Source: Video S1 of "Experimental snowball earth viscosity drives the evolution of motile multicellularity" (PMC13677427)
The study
The authors grow the green alga Chlamydomonas reinhardtii (wild-type strain CC-125 mt+, normally single-celled, about 10 µm across, swimming with flagella) in a round dish with rings of about 1×, 2× and 4× viscosity, made with the polymer Ficoll 400. Cells are placed at the centre and spread outward for 30 days (about 70 generations). The authors then examine the size, form and movement of the organisms in each ring.

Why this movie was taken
It is part of the motility analysis of organisms from the dish. It is a single-panel colour light microscopy view with no fluorescent marker; the green is the algae's own colour. Which ring the sample came from, and the viscosity during filming, are not stated for this file. The frames shown have no clock or scale bar. Motility recordings in the study lasted 10 s per field, but the frame interval and playback speed of this file are not given.

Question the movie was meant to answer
What, if anything, do the single cells and cell groups in the field do over time in terms of position and orientation?

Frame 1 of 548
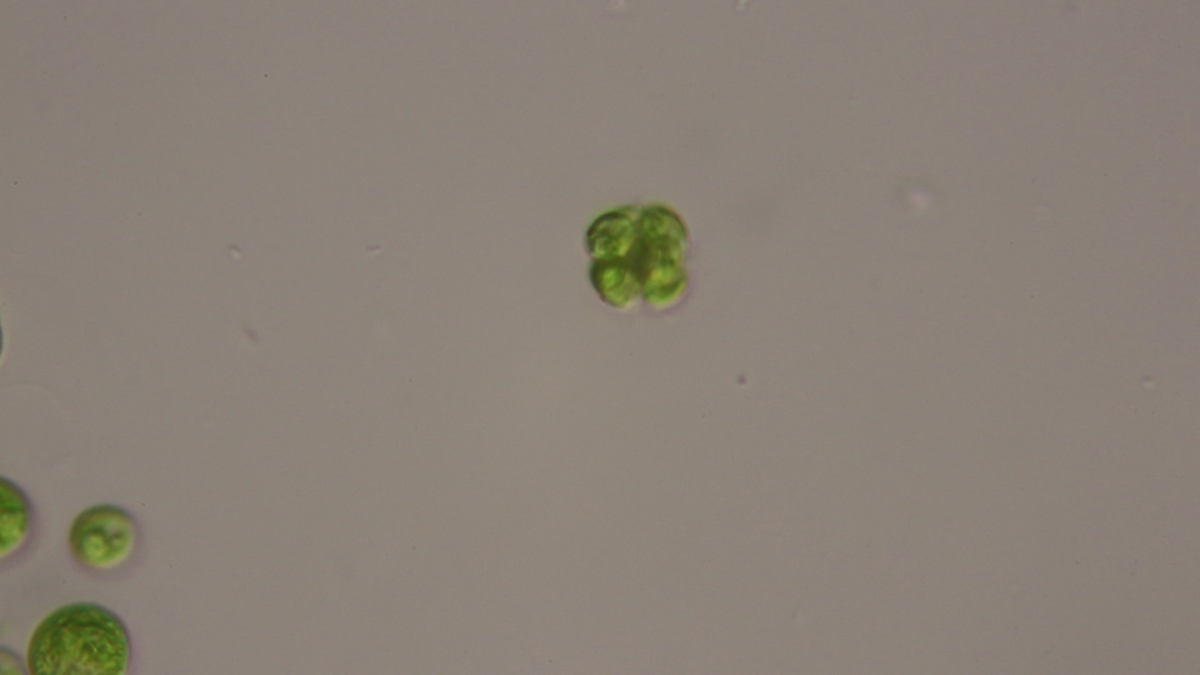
The four-lobed body alone in the open medium is a group of *Chlamydomonas* cells held tightly together, with clefts between the lobes and a darker centre where cells meet or overlap, so it may contain more than four. A few rounded single cells lie apart from it, varying in size. Chlorophyll in the chloroplast gives each cell its contrast; the round body inside the small single cell may be the pyrenoid, where carbon is fixed.

A *Chlamydomonas* cell normally swims with two anterior flagella in a breaststroke-like beat, rotating about its long axis. It grows severalfold, withdraws its flagella, then divides two or more times inside the mother wall; daughters regrow flagella and hatch using a wall-digesting enzyme. The group is about as wide as the largest single cell, which fits daughters of one mother that have not separated. A mid-division stage, a lasting palmelloid-like group or a more integrated colony would all look similar here.

Movement can help separate these: outward-facing, beating flagella could make the group turn or travel, whereas a non-flagellated group would only drift or jiggle. Flagella are not resolved, and one frame cannot show whether anything is swimming.

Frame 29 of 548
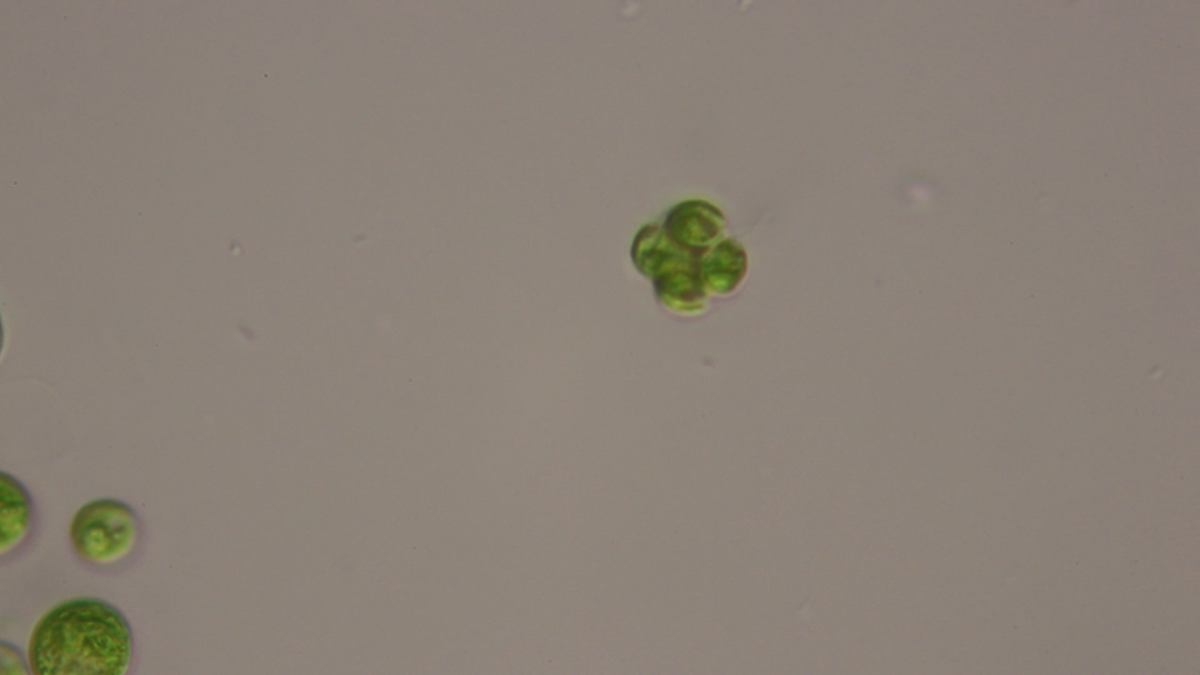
The cell group is moving under its own power: it rocks and tumbles while shifting about half its width away from where it started, and the rounded single cells barely move. Its path is uneven, with small back-and-forth excursions, then a quicker shift at the end. The lobes change from a square to a diamond layout, and their overlap changes too, so the group turns partly out of the plane as well as within it. A common current would have carried the neighbours along.

Faint hair-like lines now project from the group, mostly from the side facing away from the single cells and briefly from the underside too. They swing and bend from one frame to the next, from pointing outward to pointing upward within a few frames, so they are very probably flagella at work, which revises the earlier note that none were resolved. The stroke itself is too fast to follow. Beating flagella on differently oriented cells would push in partly opposing directions, giving much turning and little net travel; that last step is a guess.

The cells stay attached through the tumbling, so something holds them firmly, perhaps a retained mother wall or matrix. Flagellated daughters about to hatch would still look like this.

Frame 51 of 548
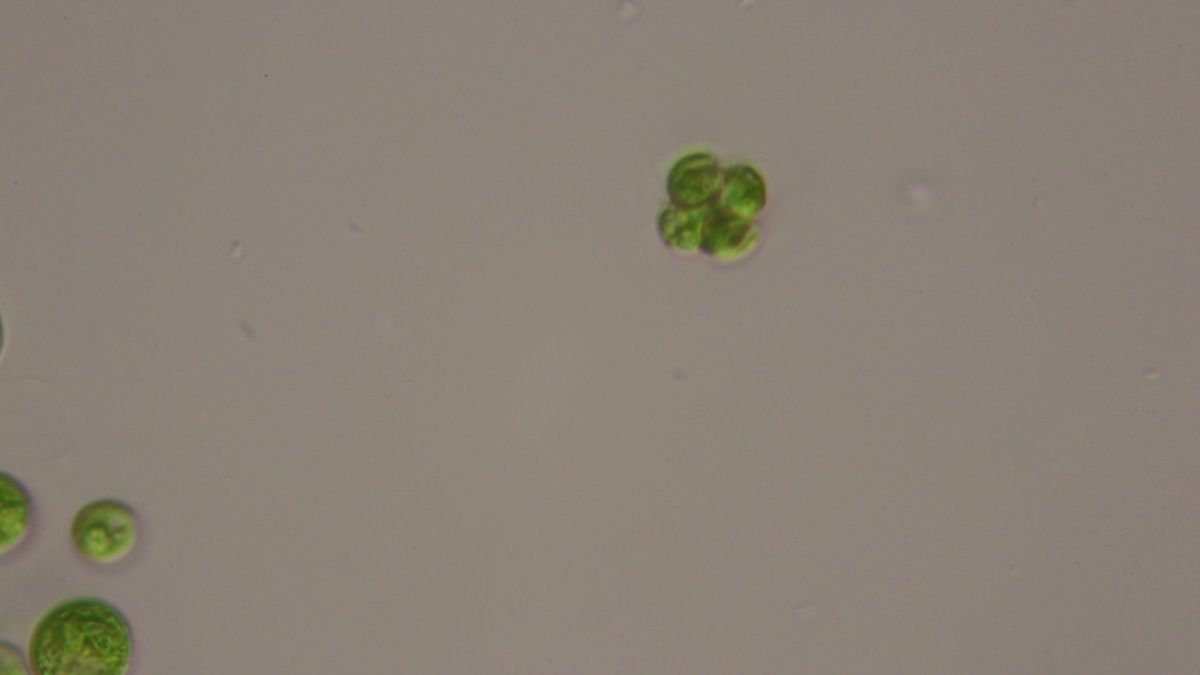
The cell group is now swimming more persistently: it travels about another half of its width away from the single cells and turns roughly 45 degrees counterclockwise. It starts with a quick shift, almost stalls, then moves on slowly. The turn keeps one direction throughout, so the earlier rocking gives way to a mostly in-plane rotation that returns the lobes from a diamond to a square layout. At this scale drag stops motion almost at once, so sustained travel needs continuous thrust. The single cells stay put and a loose speck near the group drifts the opposite way, which argues further against a shared current.

The hair-like lines near the top lobe are clearest early, on the leading side, and then fade from view. If they are flagella, they may be pulling the group forward, with off-centre thrust also turning it. The four visible lobes keep their neighbours and rotate together, behaving like one firmly joined body. Unhatched daughters and a lasting group both remain possible.

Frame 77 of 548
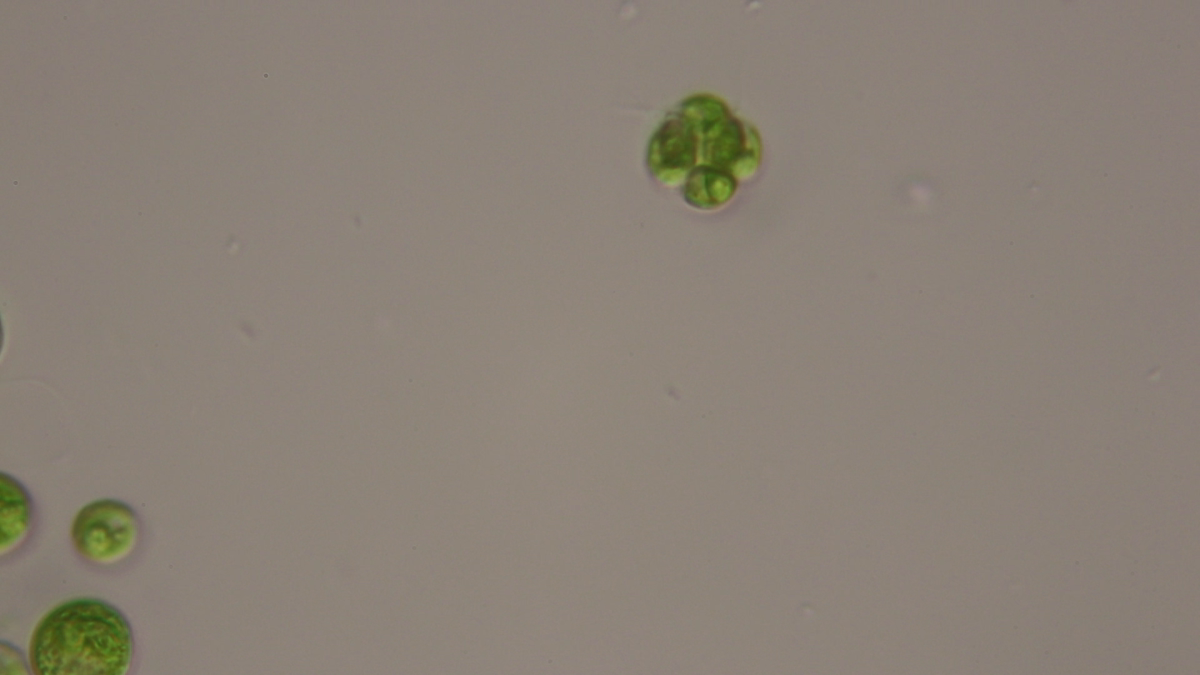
The cell group rolls out of the focal plane as it swims, exposing cells that were hidden beneath the square of four. At least five are now distinguishable: two large cells meeting along a straight pale seam, one above them, a smaller one below and one partly tucked behind. This supports the suggestion in the first note that there are more than four. Eight daughters from three rounds of division would fit, but that count is a guess.

The group first creeps, nearly stalls as the roll starts, then speeds up, ending about half its width farther from the motionless single cells. A fine line again projects from its upper flank, probably a flagellum. In a three-dimensional cluster, flagella pointing in several directions would give a changing mix of thrust and torque, which may explain this uneven progress.

The straight seam suggests neighbours pressed flat together. No loose mother wall shows around the lobes, though a close-fitting one could be invisible here.

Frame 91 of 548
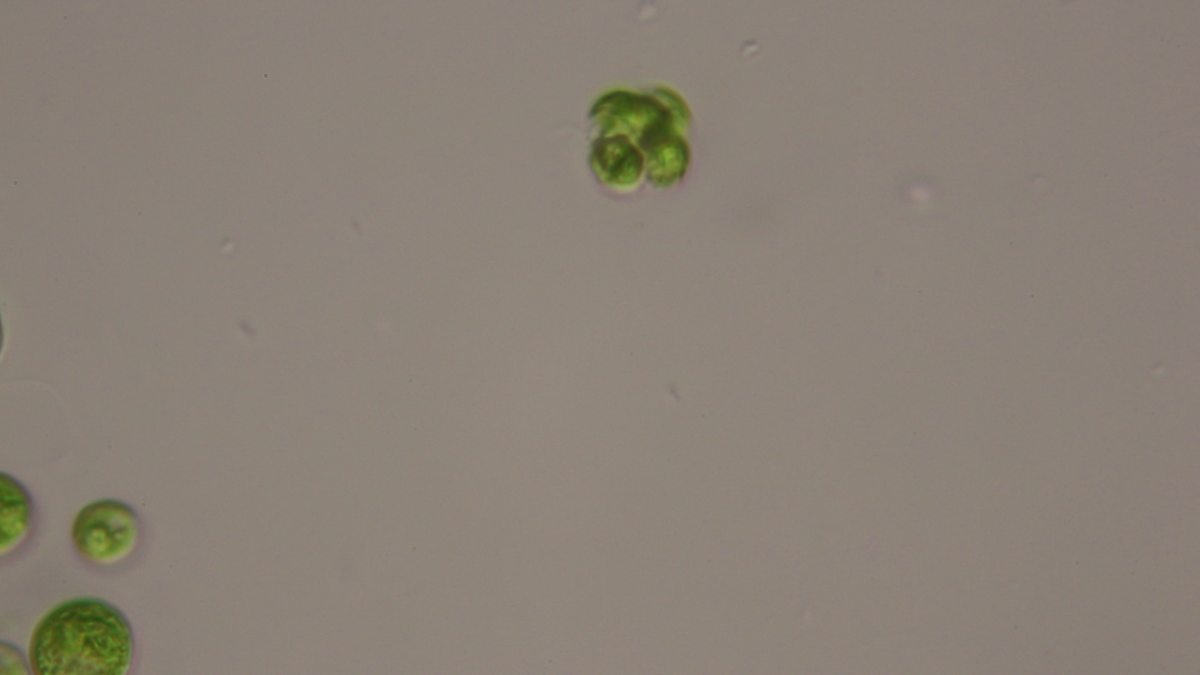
The cell group changes heading and gathers speed, travelling about half its width sideways, which brings it slightly back toward the still single cells. It creeps at first while rolling gently, then speeds up and turns more sharply near the end. The left-hand lobe swings downward as the lower one swings across, continuing the counterclockwise turn seen earlier, while the straight seam between the two large cells disappears and a deep cleft opens to view between two rounded cells. Rolling out of the plane probably explains these changes better than cells separating, since all the lobes still travel as one body.

A fine line on the upper flank persists during the slow phase, on what is now the leading side, so a flagellum there could be pulling. Faster travel and faster turning coincide, as expected if thrust is off-centre and unbalanced. Changing alignment among several flagella could produce the burst, but so could a change in their beating; neither is resolved here.

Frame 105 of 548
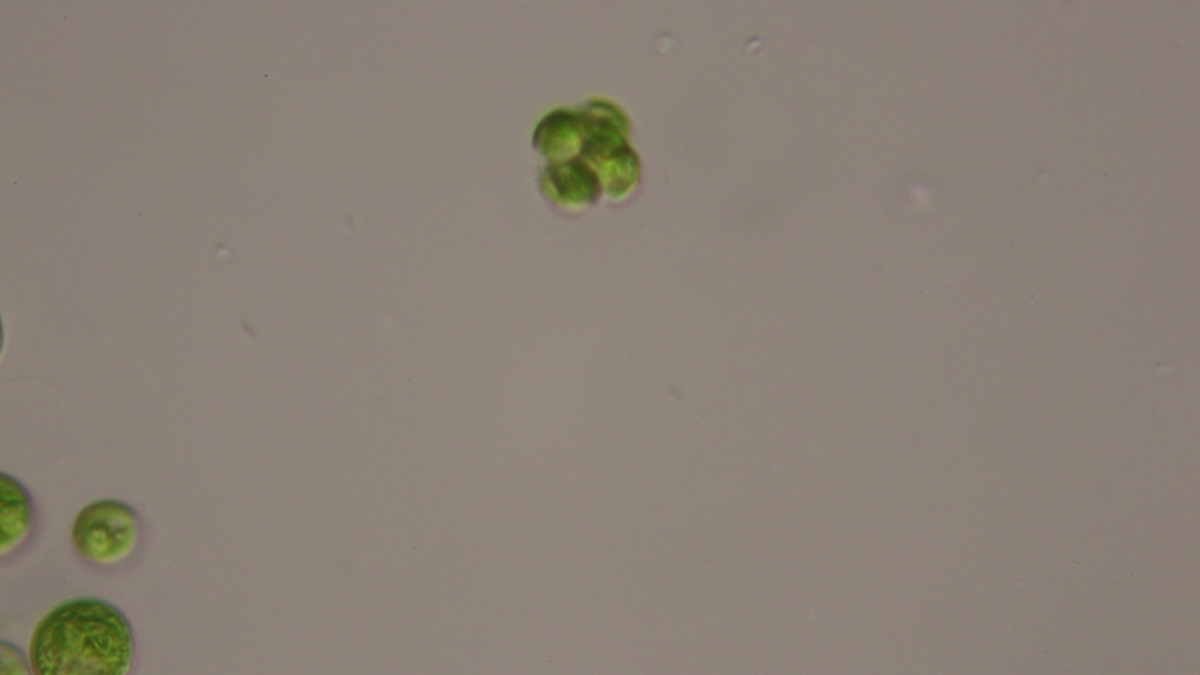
The cell group keeps its new heading and swims about another half of its width, a little downward as well, bringing it closer to the still single cells. It advances moderately, almost stalls while rolling, then covers more than half the distance in the final burst. As it rolls, the broad upper mass resolves into separate rounded cells, and for a moment four similar lobes form a cross. It then tilts slightly counterclockwise, the lower cleft narrows and a notch opens on the leading side. A crescent-shaped edge behind the upper cells again suggests a second layer.

Fine lines, probably flagella, extend from the leading flank through the slow phase, then disappear as the group speeds up. In single *Chlamydomonas* cells the breaststroke pulls from the front, so these may be pulling the group. Faster beating, blur or rolling out of focus could hide them. The cells' unbroken contact through another roll supports firm attachment, but does not tell unhatched daughters from a lasting group.

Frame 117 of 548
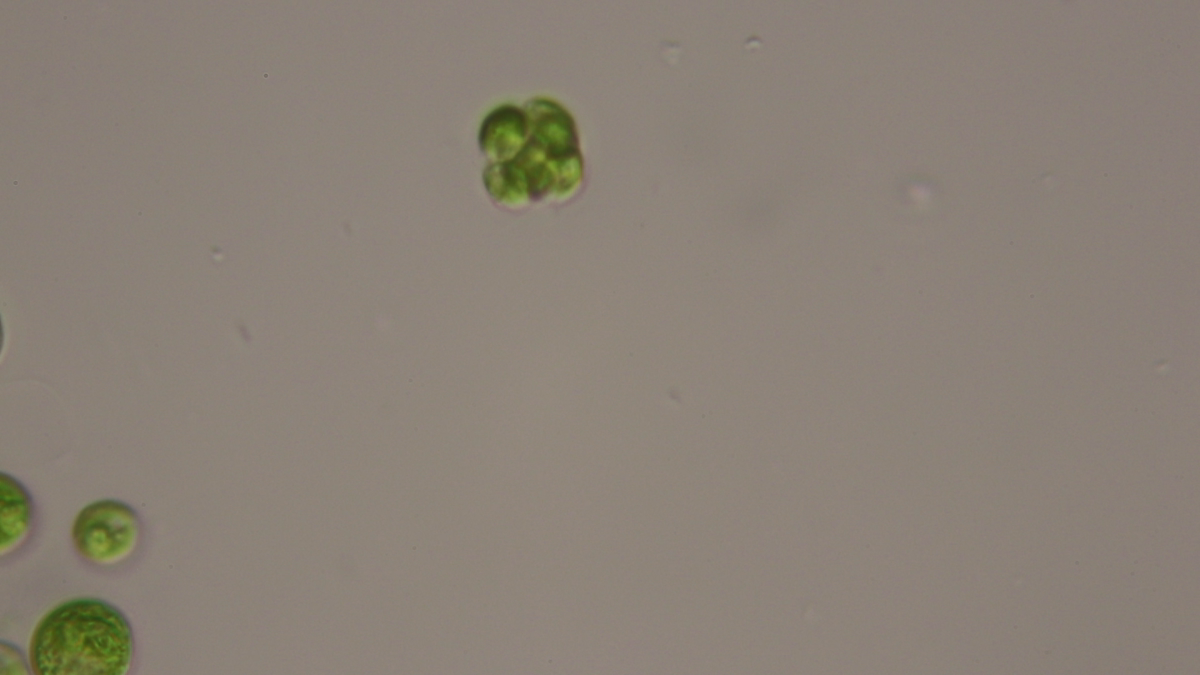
The cell group keeps swimming sideways on the same heading, but it is slowing down. It covers about half its width, most of that in the first half of the interval, then creeps. The still single cells could simply be stuck to the glass, so small suspended particles are the better control for flow: they shift at most about a quarter as far, and not all the same way, so the group is propelling itself.

As it slows, the group rolls mainly out of the plane. The lobes first level into a square, with little in-plane turning afterwards, then another rounded cell comes into view between the two lower lobes. At least five cells are now distinct, strengthening the case for a second layer.

Slowing while rolling fits flagella being carried to new angles, so less of their thrust points along the path. A weaker beat would also fit; no beat is resolved. The cells remain joined, and none is seen hatching.

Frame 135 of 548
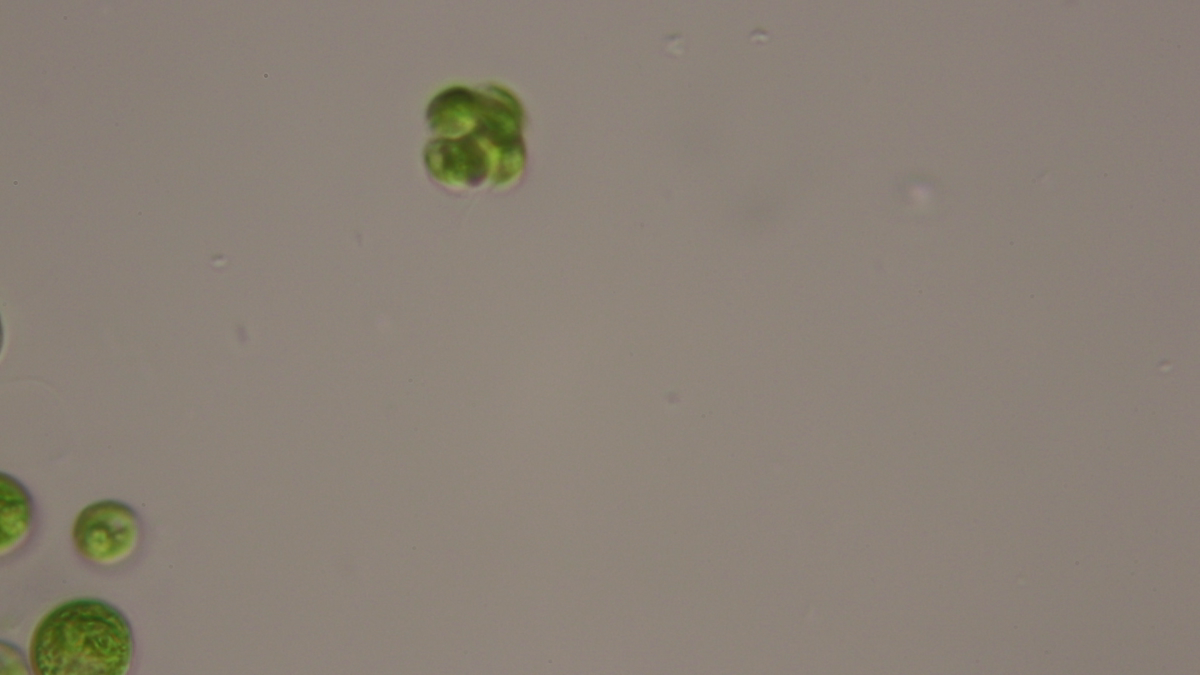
The cell group swims on along roughly the same sideways heading, about half its width again, now veering slightly upward. It advances in uneven steps, pausing midway and making its largest advance at the end, so the slowing in the last note was temporary. The nearby specks shift far less and mostly in other directions, so the group is still propelling itself.

The group also rocks. Its lobes tilt slightly clockwise late on, then swing back to a square during the final advance, while the inner cells come into and out of view as it rolls. This back-and-forth fits an off-centre push whose balance keeps changing, probably from flagella on cells facing different ways.

A fine line now trails from the underside, beside the path rather than ahead of it. If it is a flagellum, the lines are not confined to the leading flank, which weakens the idea of simple pulling from the front. The lobes remain joined throughout.

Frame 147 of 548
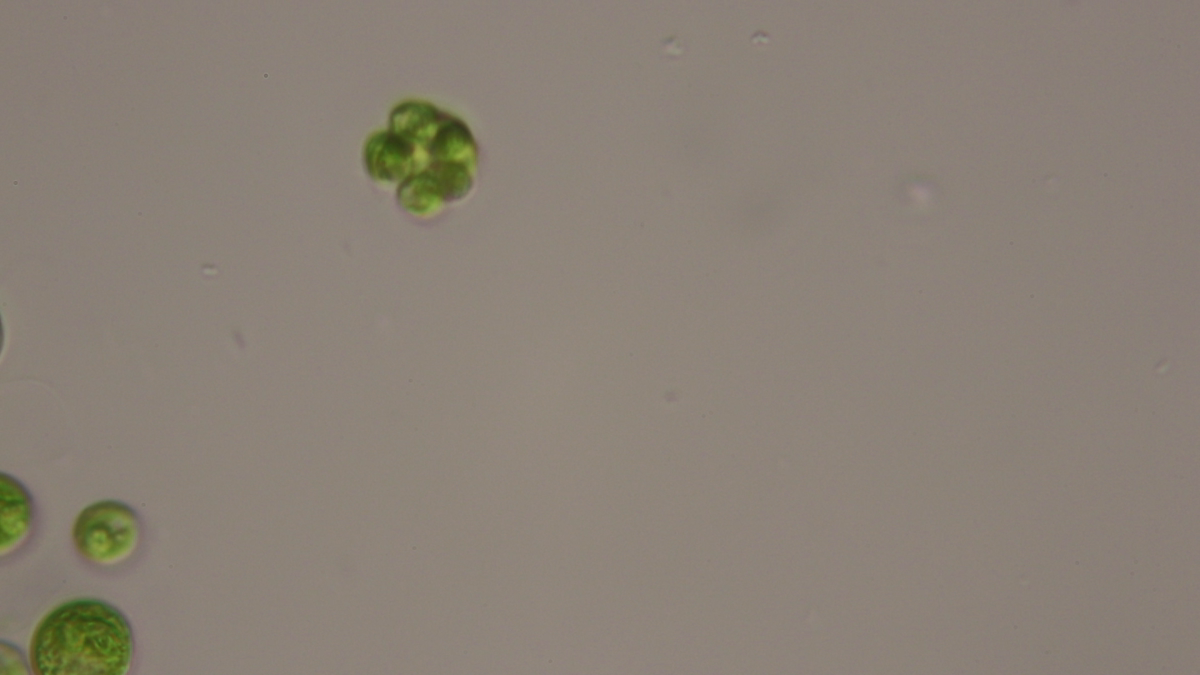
The cell group turns while it travels, swimming about half its width toward the still single cells. Over the first half it rotates some 45 degrees counterclockwise, which carries the lower-left lobe to the bottom, yet it still covers more than two fifths of the distance, only a little slower than afterwards. It then moves slightly faster, veers downward and rolls out of the plane. Nearby specks drift much less, so it remains self-propelled.

The fine line on the underside fades, and another projects forward from the cleft between the left and bottom cells as progress quickens. These are probably flagella on different cells, so forward pulling remains possible. Off-centre thrust would turn and move the group together in this way, with the balance shifting as different flagella contribute or as the group takes a new angle to its path; no beat is resolved.

The roll shows five similar-sized rounded cells around a pale centre. Little chlorophyll lies there from this angle, suggesting a gap or clear matrix, though light bending could brighten it. Eight daughters would still fit if others are hidden. All five stay joined.

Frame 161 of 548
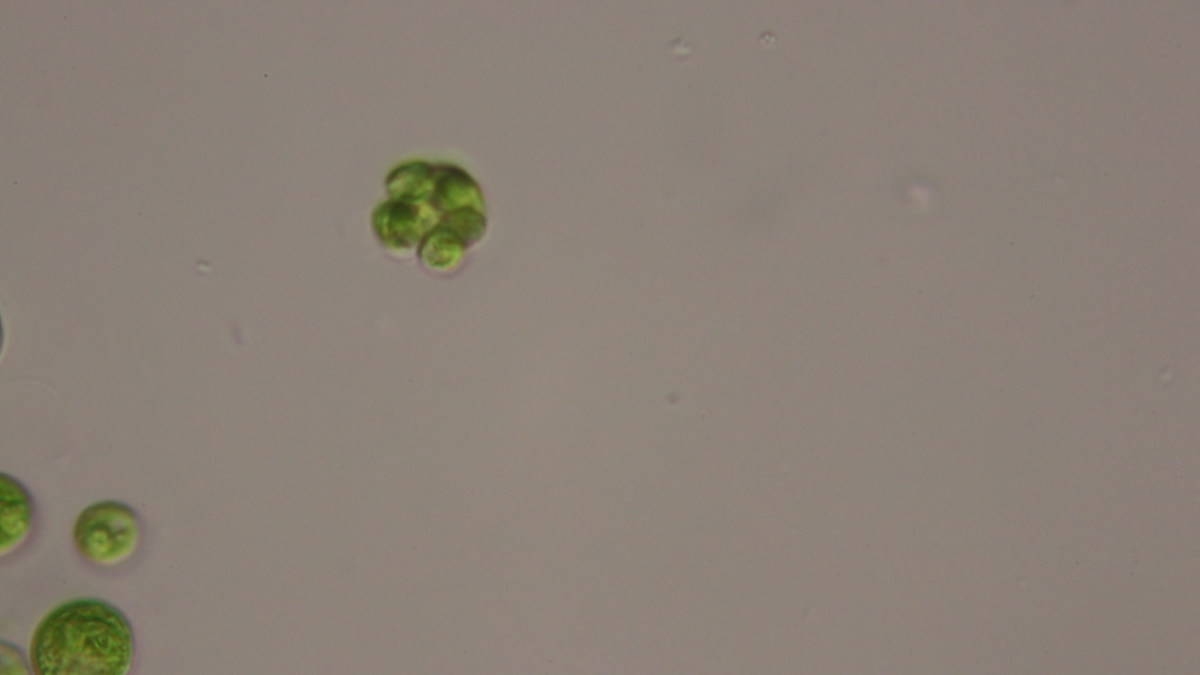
The cell group completes the downward turn begun in the last note and swims about half its width almost straight down, a little closer to the still single cells. It barely moves at first, makes one step, stalls, then covers most of the distance in a surge before easing off. Specks nearby shift by at most a tenth of its width, in different directions, so it is still self-propelled.

Its body rocks as it goes. The lowest cell swings counterclockwise and a deep cleft opens beside it while the right-hand cells merge in outline; both changes then largely reverse. Such rocking during progress would fit opposing off-centre pushes from several flagella. One fine line, probably a flagellum, shows for a moment beside the lowest cell during the early step and then is lost. It lies on the leading side, which is compatible with pulling from the front but does not show it.

The same five cells keep their order around a pale centre that persists, though altered, through the rocking. That slightly favours a real gap or matrix over an optical effect.

